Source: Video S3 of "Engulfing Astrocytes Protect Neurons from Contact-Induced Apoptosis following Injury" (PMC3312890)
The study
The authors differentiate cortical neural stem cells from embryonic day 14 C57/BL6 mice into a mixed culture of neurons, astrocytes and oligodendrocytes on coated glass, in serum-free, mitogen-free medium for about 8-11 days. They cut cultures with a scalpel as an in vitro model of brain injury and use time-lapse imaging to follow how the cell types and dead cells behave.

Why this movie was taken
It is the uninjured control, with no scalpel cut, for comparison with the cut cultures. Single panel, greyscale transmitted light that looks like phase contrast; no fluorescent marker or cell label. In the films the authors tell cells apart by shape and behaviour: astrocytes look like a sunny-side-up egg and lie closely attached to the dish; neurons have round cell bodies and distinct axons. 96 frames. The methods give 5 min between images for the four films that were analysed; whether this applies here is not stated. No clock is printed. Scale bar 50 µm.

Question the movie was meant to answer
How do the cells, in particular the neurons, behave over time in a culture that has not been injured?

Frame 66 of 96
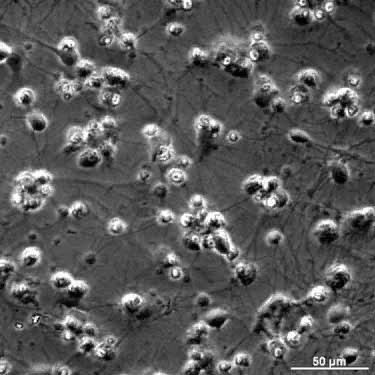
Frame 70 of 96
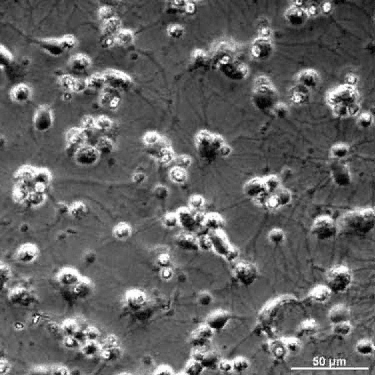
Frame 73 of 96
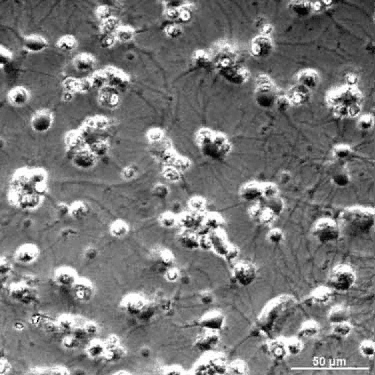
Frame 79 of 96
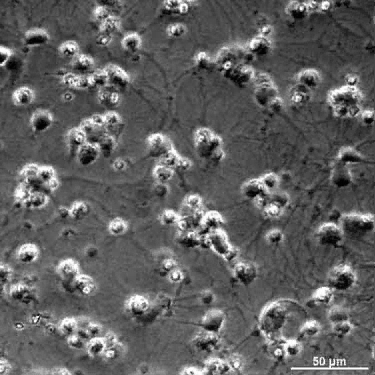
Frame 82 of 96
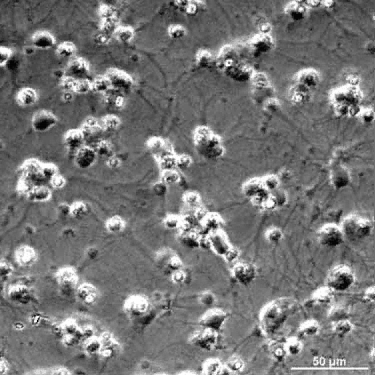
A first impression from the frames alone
Small pale body crosses more than 20 µm without a clear leading process and merges into a clump edge. The notes called this a small cell changing clumps. It stays small, round and ring-like, with no spindle stage, drifts toward the compact clump over about 16 frames, reaches its edge near frame 82, then turns into an ill-defined pale granular patch by frames 85-96. This differs from the rest-and-jump travel of the neuron-like cells. It may be a dying cell or fragment towed in by an unseen flat glial cell or by a contractile neurite, the first step of corpse collection. Ordinary crawling by a small cell is the alternative. Seen: smooth travel and loss of definition on arrival. Inferred: towing or uptake.

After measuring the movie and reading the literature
Small round body moves between two cell clumps
In an uncut brain-cell culture one small round body, perhaps a dead cell or fragment, leaves one clump and moves about 27 µm to another, much as the same paper describes astrocytes dragging dead cells in cut cultures.

One small round body in this uncut control culture really does change clumps. It comes free of the column-shaped clump at about frame 62-63, moves down-left, turns up-left and stops at the right edge of the compact clump at about frame 83: 26.7 µm net, 21 µm of it in frames 66-82, then almost nothing. Drift is below 2 px. Among 92 bright spots tracked over frames 64-83 it moved furthest; the median was about 2 µm. This is one event, not a pattern.

The decisive tests, for death, glial identity and uptake, cannot be run on an unlabelled film. The test of a pulling tether was inconclusive: a thin line lies ahead of the body in frames 67-73, but it is already there before the body arrives and is no stronger than other lines in the substrate. It may be a track. A tapered strand also joins the body to the clump it is leaving in frames 77-79, which fits a trailing process or a held attachment as well as a tow.

The first description needs changes. The body leaves earlier, travels unevenly and is not free of attachments. On arrival its ring fades from 48 to 23 grey levels while sharpness is flat and two reference bodies do not fade, yet a ring remains at frame 96. Local height or overlap could explain that, so uptake is not shown.

A small dead cell or fragment moved by a flat glial cell is the best reading, at 50%. Three of three corpses marked by the authors in Video S1 move at 0.6-1.8 µm per frame, near the 1.3 here if frame intervals match. One spindle migrant moved at 9.6. A small crawling cell (25%) and transport by a neuron's process (20%) remain open.

The source paper is the nearest known work. It describes astrocytes adhering to and gathering corpses after a cut (Fig. 3A, Video S1), shows similar phagocytosis-gene expression in cut and uncut cultures (Fig. 7B), and reports only 4.3% more dead cells after cutting. Gathering in an uncut dish is therefore expected. The figures opened (1-5 and 7) do not show this film. What is left is a single likely example in an uncut culture. A handover between two cells is possible but rests on faint strands (10%). Annexin V with a glial membrane marker would settle it.

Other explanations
(a) A small live cell crawling along an existing fibre, with the line ahead as leading and the strand behind as trailing process: about 25%. For: changes direction, uneven steps, a trailing strand. Against: no spindle or growth-cone shape; the line predates it; the strand thickens toward the column, not the body; it fades after arrival.
(b) Moved by a neuron's process: about 20%. For: S5's legend and Fig. 4 show a corpse attached to a neuron's process. Against: no neuron-like soma seen pulling at the receiving edge.
(c) Passive drift, flow or stage movement: under 5%. Drift is under 2 px, the path bends, and most of 92 tracked spots move only about 2 µm.
(d) For the fading only: general defocus is excluded. A local change of height, or overlap by the clump's own edge, is not excluded and explains it as well as uptake does.

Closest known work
Nearest opened: PMC3312890 (the source). Same: round corpses moved toward an astrocyte soma, at a speed I measured in S1. Different: scalpel-cut cultures and an astrocyte identified by the authors. Left as new: only one unlabelled, similar-looking transfer between two clumps in an uncut culture. Also opened in passages: PMC10276914, human astrocytes engulf and store UV-killed neurons without a cut; different species, induced death, and the tracked cargo was tau aggregates. Abstracts only, not opened: PMC7667883 (astrocytes extend processes to engulf microglial debris), PMC9592609 (astrocytes clear microglial debris).

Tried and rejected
Stage drift and flow. The first set of reference tracks is dropped: several were unreliable (correlation down to 0.31) and the two still 'bodies' may have been seeded off-centre; the census in a check replaces it. The line search locked onto clump edges in frames 62-64 and 87-96, and line contrast was not separable from the null patch: counts against a proven tether. First reference-ring contrast was off-centre and was redone. A second ring at another clump's edge, picked by brightest-spot position, moves out about 7 µm between frames 60 and 61, stays to 67 and is back by 69: compatible with a held body, but it does not change clumps, so it is not a repeat.

